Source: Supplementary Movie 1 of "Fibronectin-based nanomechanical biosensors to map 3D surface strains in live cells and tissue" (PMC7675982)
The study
The authors make an ultra-thin, fluorescently labelled fibronectin square mesh (the NMBS), lay it on cells or tissues, and follow its deformation by live 3D imaging to measure surface strain.

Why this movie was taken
It is the single-cell test. A cultured human skeletal muscle cell (HSMC) on a glass coverslip, untreated apart from labelling, carries a mesh of 2 µm lines at 2 µm spacing on its free upper surface; mesh also lies beside the cell. Green is the cell (CellTracker Green), shown as a rendered surface. The mesh is Alexa-647 fibronectin (magenta in the paper's figure). In the strain view, each segment between mesh nodes is coloured by its length change from the reference state: red tensile, grey near zero, blue compressive (bar -0.60 to 0.60). Yellow lines in the view labelled 3D displacement vectors show node movement. Confocal stacks (1 µm z-steps) were taken every 10 min, over 20 min, so many frames are animation or changes of view rather than new time points. Single panel; scale bar 10 µm.

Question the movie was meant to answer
How does the mesh deform over time on and around a single live cell, and where, in which direction and how strongly is the surface strained?

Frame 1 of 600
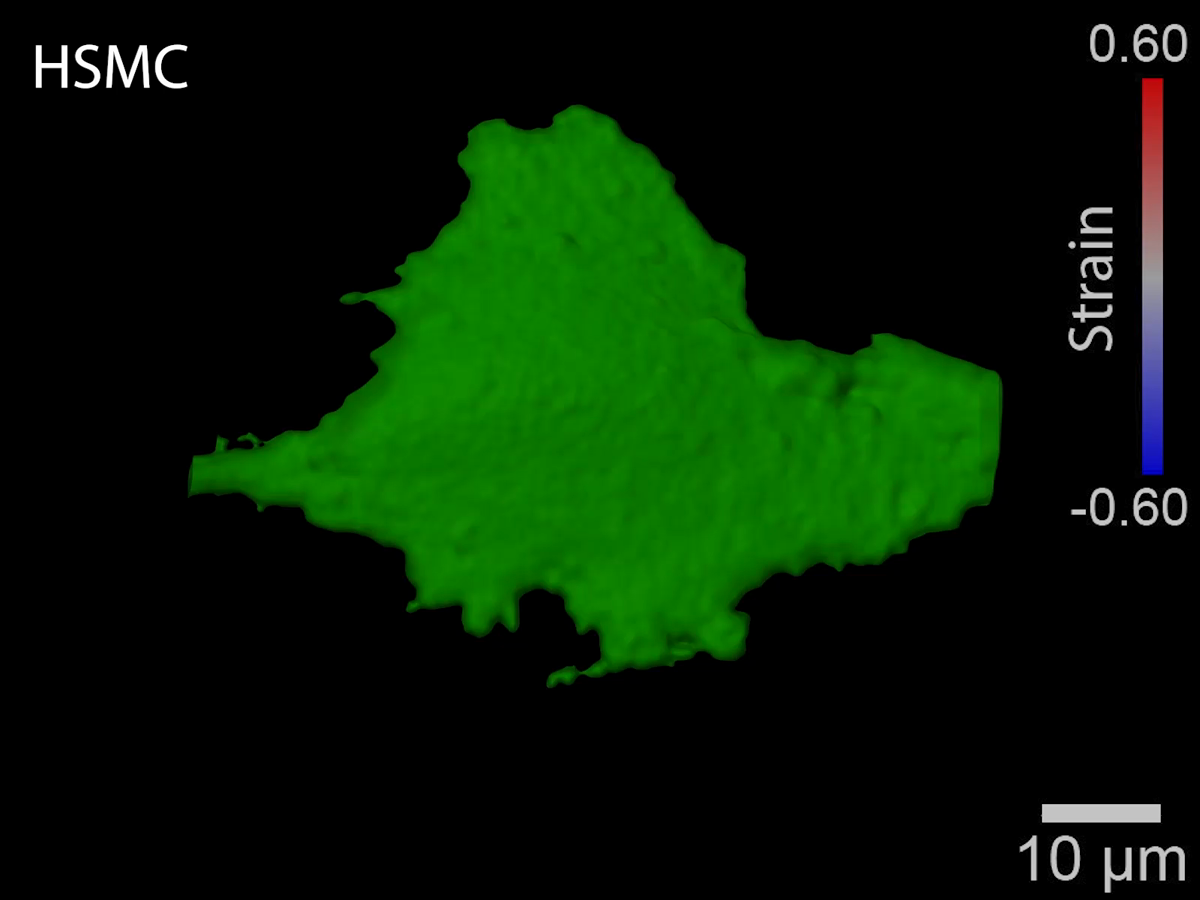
This human skeletal muscle cell is well spread and adherent, the state in which it can pull on its surroundings. In such cells, myosin II generally tightens actin bundles anchored through integrins to matrix on the glass, while actin polymerisation pushes the margin outward. Integrins on the free upper surface can also bind fibronectin, so a fibronectin mesh laid there should be carried along by the membrane and the actin cortex beneath it. Changes in the distance between mesh nodes would then report local stretch or compression, with mesh beside the cell showing how far its pull reaches.

CellTracker fills the cytoplasm and outlines a broad, flattened body about 50 µm across, drawn into arms on opposite sides. Concave edges between the projections suggest a margin under tension, held at discrete adhesions, and the short spikes and thin tags are probably filopodia or retraction fibres; a single view cannot tell which. Both arms end in abrupt, straight faces, most likely cut by the imaged volume, so the cell is probably longer than its visible 65–70 µm. The mesh is not yet displayed, so strain cannot be read, and this shape alone shows neither contraction nor migration.

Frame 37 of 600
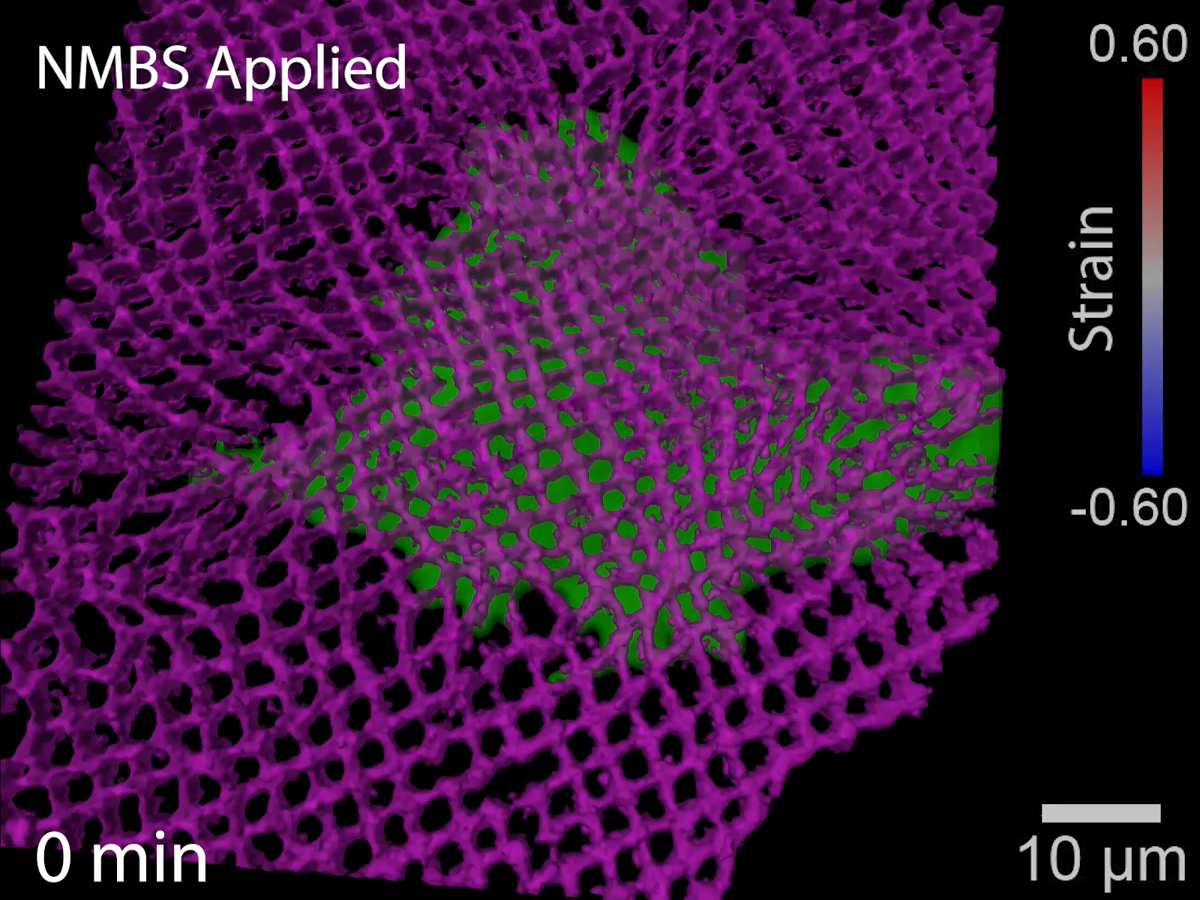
The cell now carries the fibronectin mesh on its free surface, and by the first time point the two are probably already mechanically joined. The mesh follows the cell body as a continuous lattice, with CellTracker showing through its openings. The cell's outline is identical before and after the mesh appears, because the display has changed rather than the cell, so this says nothing about how the cell reacted to the mesh.

At 0 min the lattice is already uneven. It stays fairly square over the central body and on the glass below it, but is finer and crowded over the upper lobe. Its lines skew and gather around the narrow arm, with gaps beside it, and are drawn out beyond the lobe's tip. Integrin-linked actomyosin pulling inward before imaging could do this, but so could draping over a raised cell, or uneven release and tearing during transfer. Only later node movement can separate these.

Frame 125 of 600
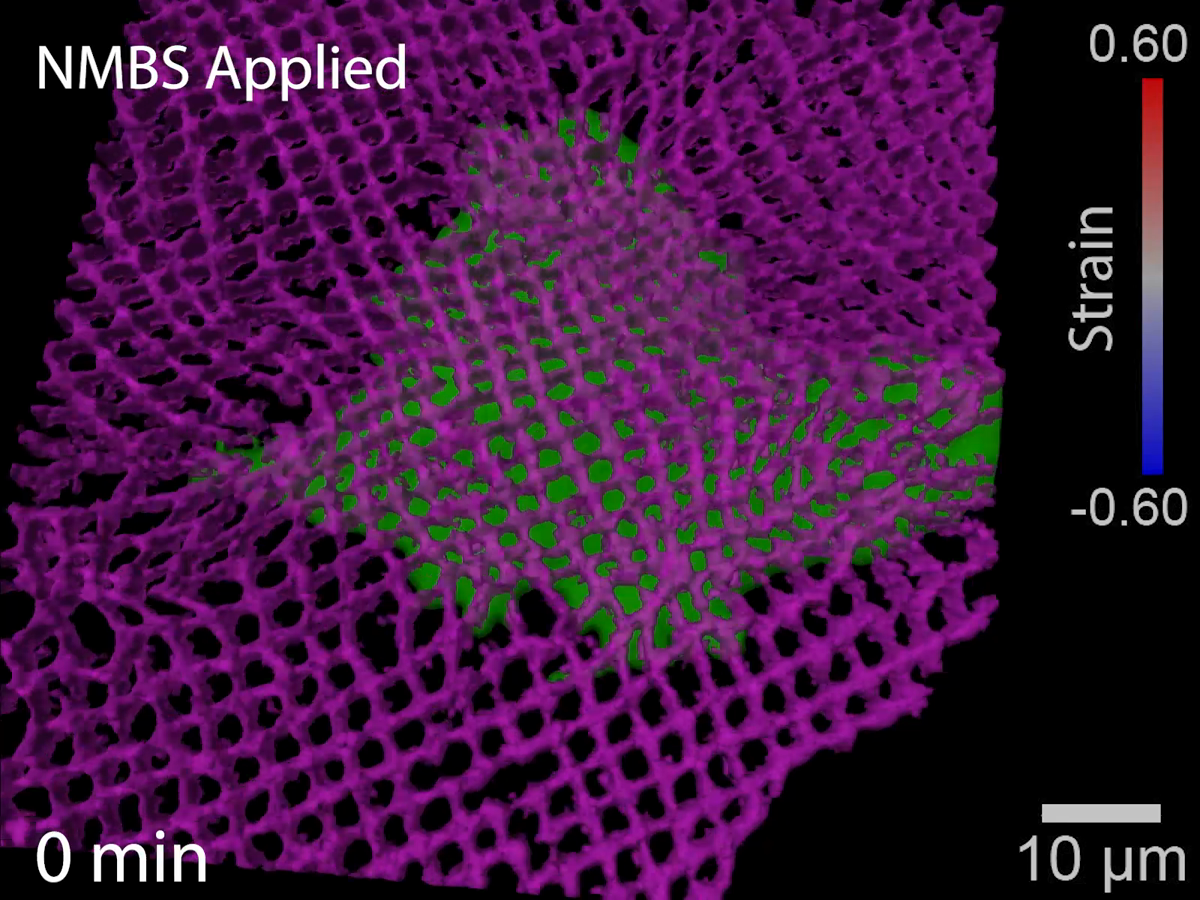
The cell retracts its narrow arm between the two time points shown. At the second, labelled 20 min, CellTracker ends at a nearly straight margin roughly 20 µm inside the former tip, so the arm withdrew at an average of at least about 1 µm/min, while the opposite arm stays extended. The current frame is a replay of 0 min, so the arm has not grown back.

Adhesions under the arm probably let go while myosin II kept shortening the actin bundles behind them. The fibronectin responds where the arm withdrew: its crowded, skewed lines open into pores elongated toward the new margin, and a wide hole appears beside the upper lobe, while mesh farther out on the glass shifts by less than 1 µm, by much the same amount everywhere, as drift would make it. This local, time-dependent distortion makes draping or transfer damage alone unlikely and fits a cell towing matrix bound to its surface. Very thin cytoplasm could drop out of the rendered surface, but the accompanying mesh deformation favours real retraction. Its size and sign await the strain view.

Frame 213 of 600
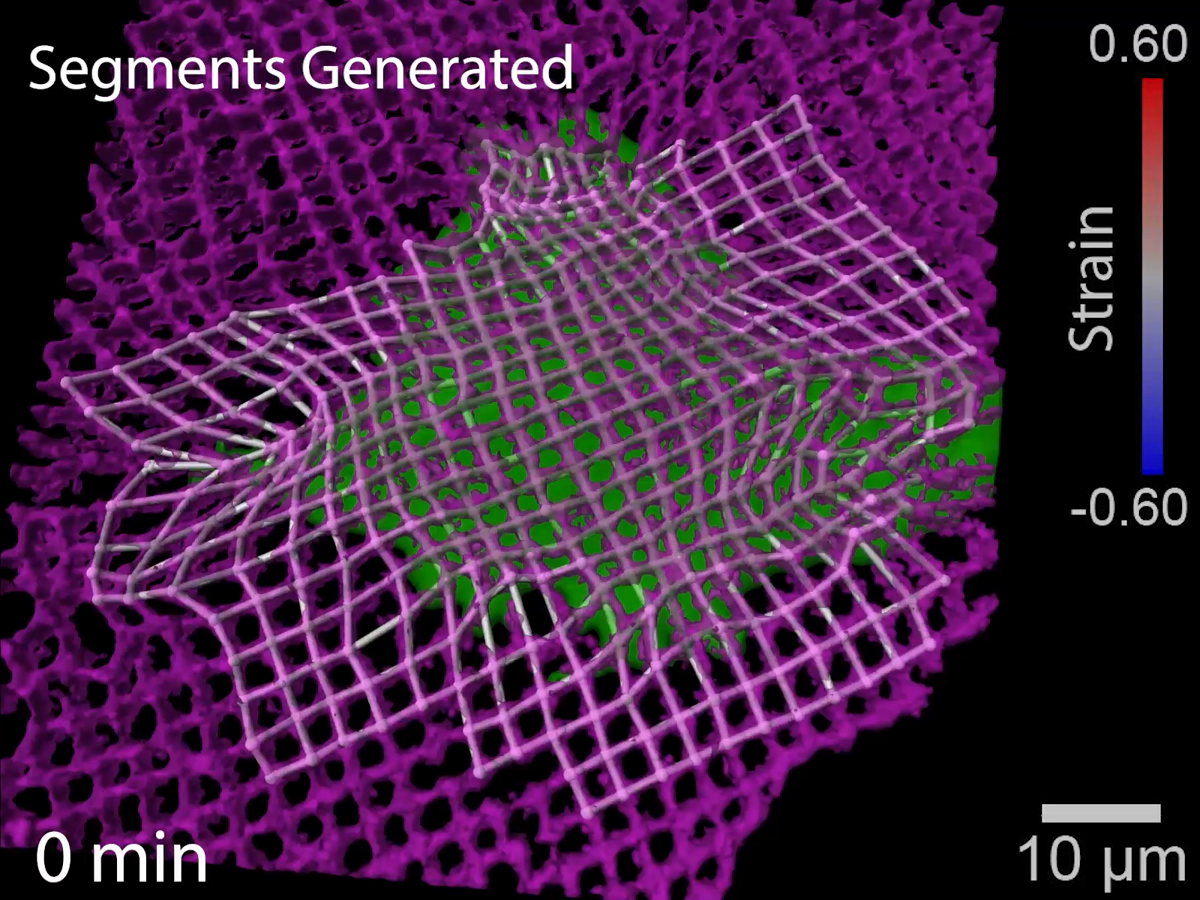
The cell does not change in this interval: the time point stays at 0 min while the mesh crossings and the segments joining them are marked. The traced fibronectin does show more clearly how the matrix was arranged on the cell before tracking began. Over the central body the grid is nearly square, whereas its lines bend inward and converge at the base of the narrow arm, skew along the opposite arm, and crowd over the upper lobe to perhaps half the spacing seen on open glass, though a sloping surface could exaggerate this.

Inward bending at the arms would fit actomyosin already pulling through integrins there, but placement could also contribute. The segments are neutral, so 0 min is probably the reference and any earlier prestrain will not be counted. Several pale segments near the narrow arm and lower margin cross gaps; there, length change would report separation of nodes, not necessarily stretch of intact fibronectin.

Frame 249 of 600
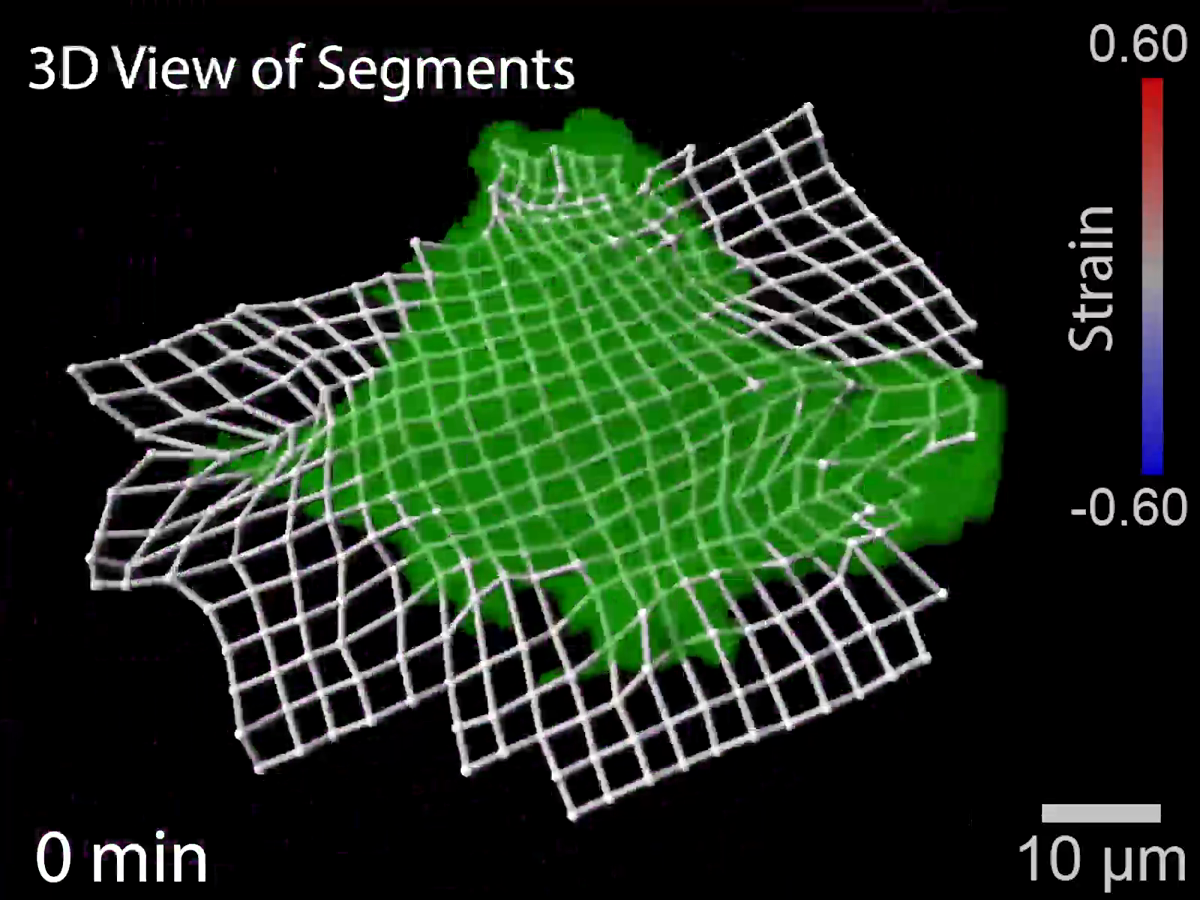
The cell does not change here: the time point is still 0 min, and the fibronectin has only been hidden to leave its traced segments. CellTracker now shows how the matrix relates to the cell. One linked grid runs from the upper surface across much of the margin onto the glass, so pulling by the cortex could be passed to fibronectin the cell does not cover. Lines from both flanks converge on the narrow arm, and pores are drawn into slanted diamonds beside the shoulder between the upper lobe and the broad arm. Both patterns would fit earlier inward pulling, though placement remains possible.

The tips of the upper lobe and broad arm, and patches of the lower margin, lie outside the traced grid, so strain there will go unreported. Segments tinted by CellTracker probably reflect a translucent rendering and are not evidence that the cell has engulfed the mesh.

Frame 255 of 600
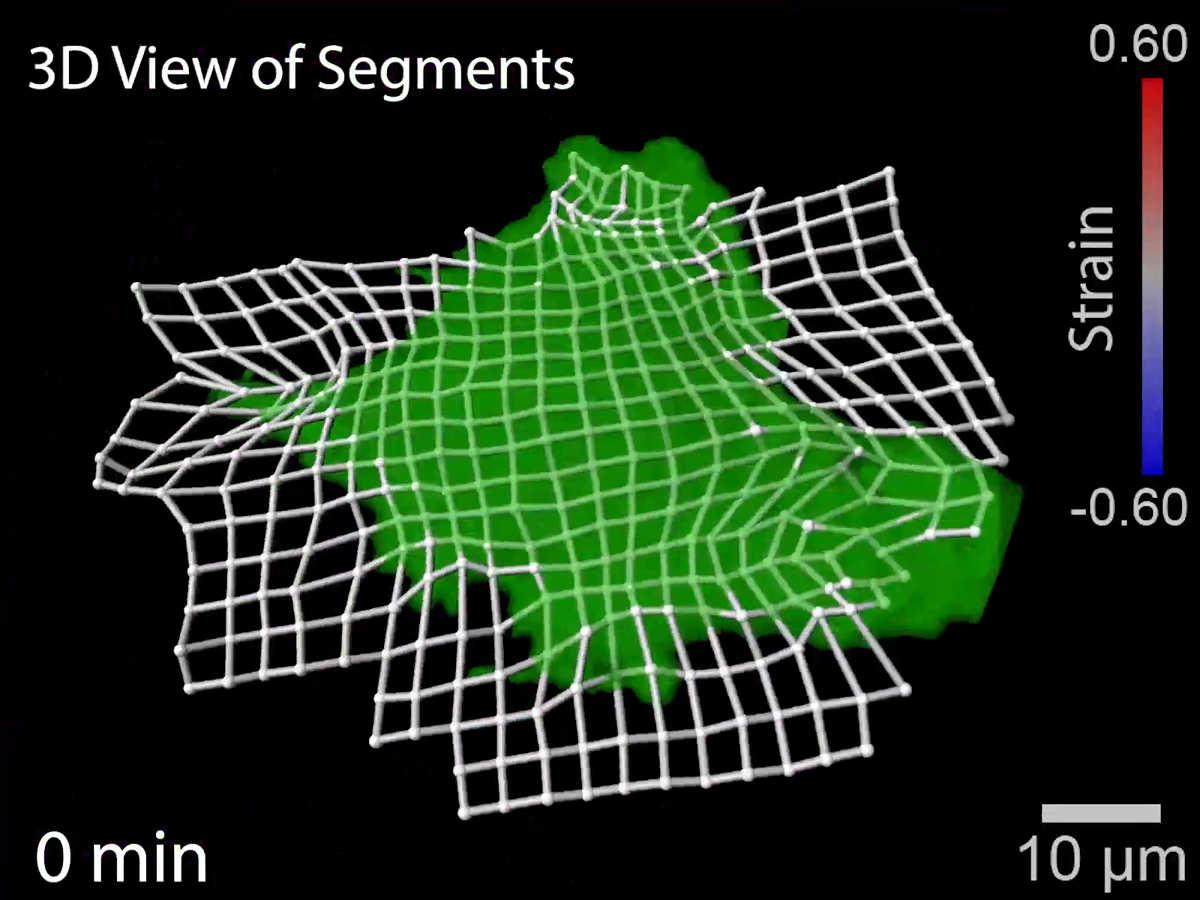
The cell and its fibronectin do not change here. The time point is still 0 min and the segments remain neutral, so only the viewpoint turns and the apparent shift of the mesh is not displacement or strain.

The turn does help test whether the starting distortion belongs to the matrix. Fibronectin lines still converge on the narrow arm, pores beside the upper lobe stay slanted, and the lobe keeps its finer spacing, so viewing angle alone probably does not create these patterns. The central grid stays comparatively regular, with the distortion concentrated around the projections. In other spread cells, the strongest traction is often near such extensions, so this distribution would fit actomyosin pulling there through integrins. It still cannot exclude uneven placement or draping, and because this state is probably the reference, the coming strain values should report only what the cell adds afterward.

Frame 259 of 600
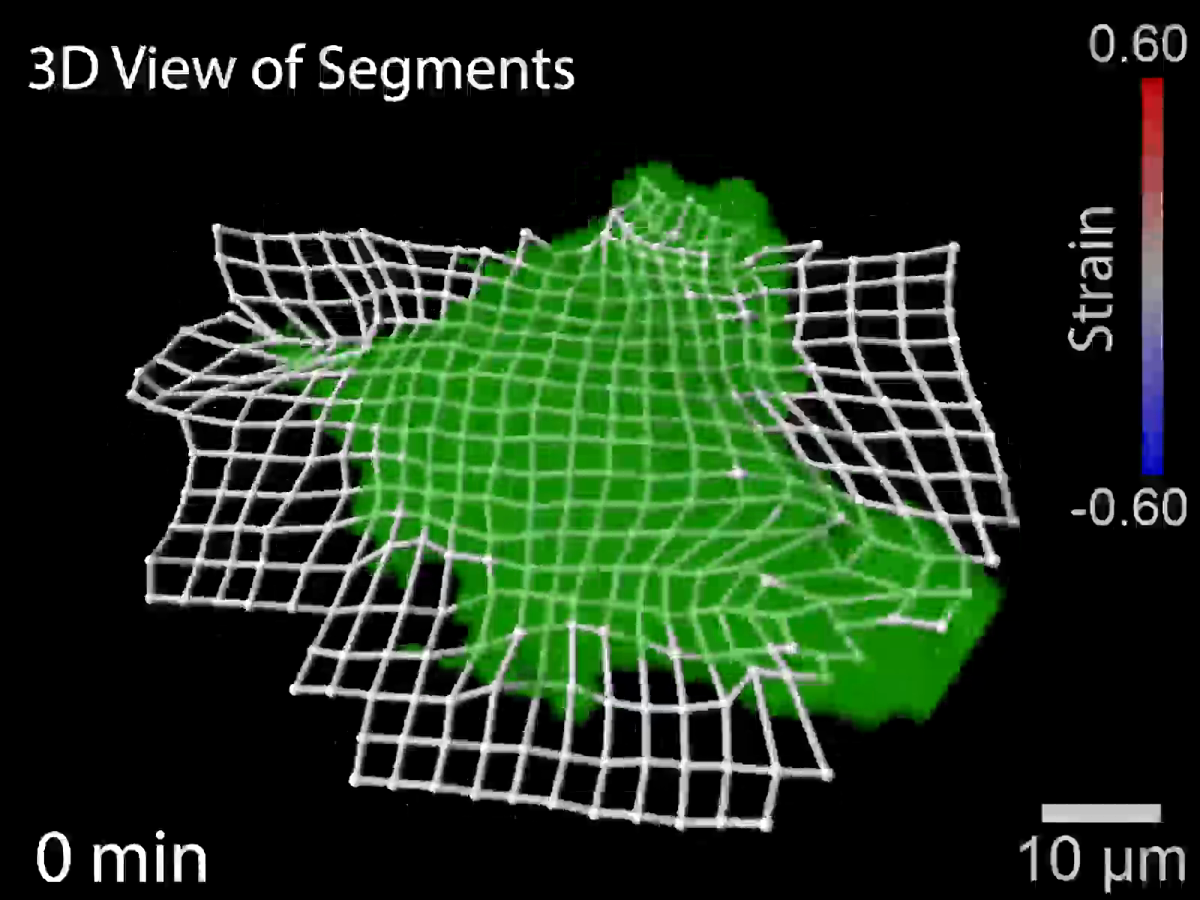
The cell and its fibronectin are unchanged: the clock still reads 0 min, the segments stay neutral, and cell and mesh turn together as the viewpoint rotates. Nothing here reports contraction or strain.

The new angle does suggest relief. Along the shoulder between the upper lobe and the broad arm, the fibronectin lines bunch over a shaded flank before opening onto the glass, so the matrix probably descends the cell's side there. Some of the crowding and slanted pores could therefore come from draping over a slope, which weakens any reading of them as earlier actomyosin pulling. On the lower side of the broad arm, several traced segments end freely, without joining the grid on the glass. If the fibronectin is really broken there, and not just untraced, the cortex could pass little force outward through it at that point.

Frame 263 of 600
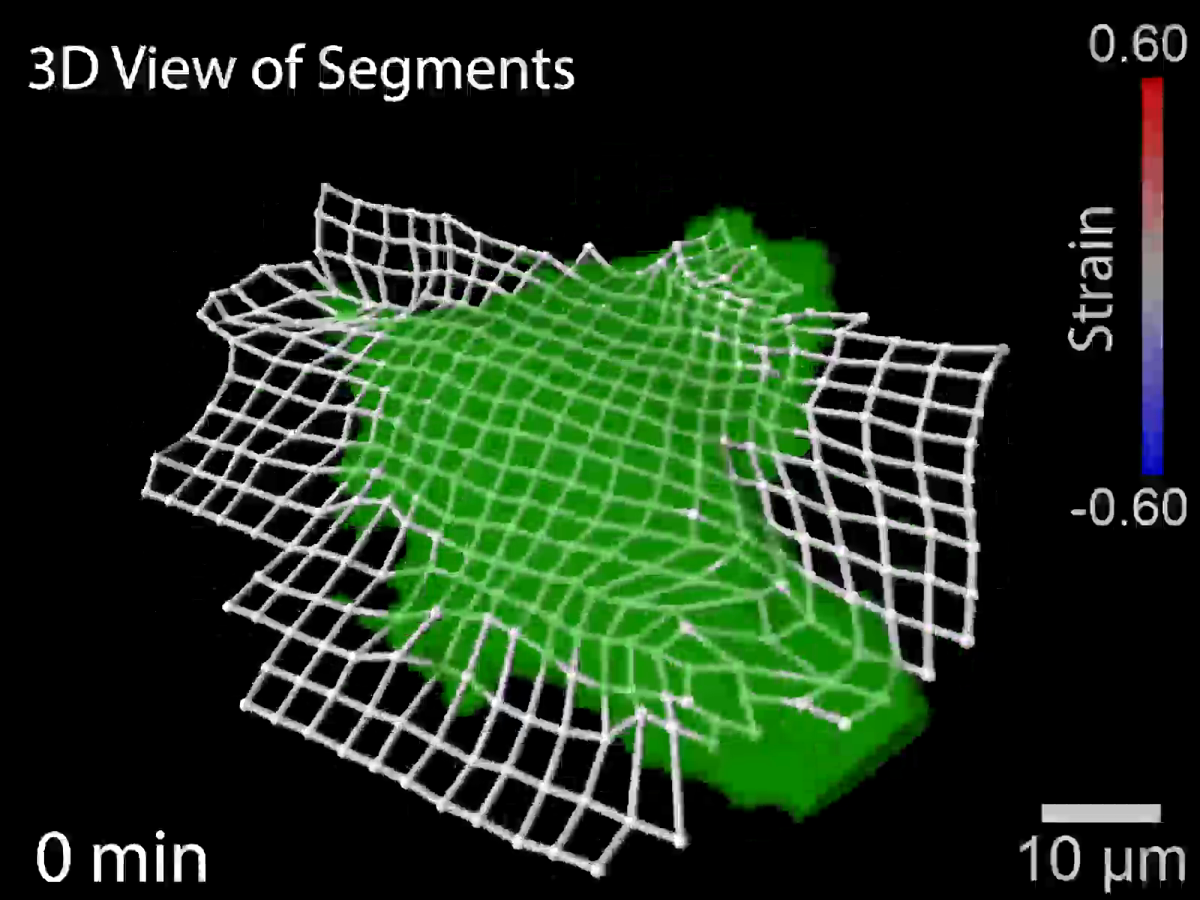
The cell and its fibronectin do not change here. The clock stays at 0 min and the segments stay neutral while both turn together, so there is no contraction or strain to report.

The turn separates the matrix's starting distortions. On the glass beside the shoulder, the outer pores now look closer to rectangular, so my earlier view that their slant was largely independent of viewing angle was too strong. Over the broad arm, however, fibronectin pores remain long, narrow and irregular, fanning from the body toward the tip, and lines still converge on the narrow arm. These distortions probably belong to the matrix itself. Cortical actomyosin pulling through integrins along the arms' axes could have made them, but so could draping or tearing. With 0 min as the probable reference, the strain map would not settle which.

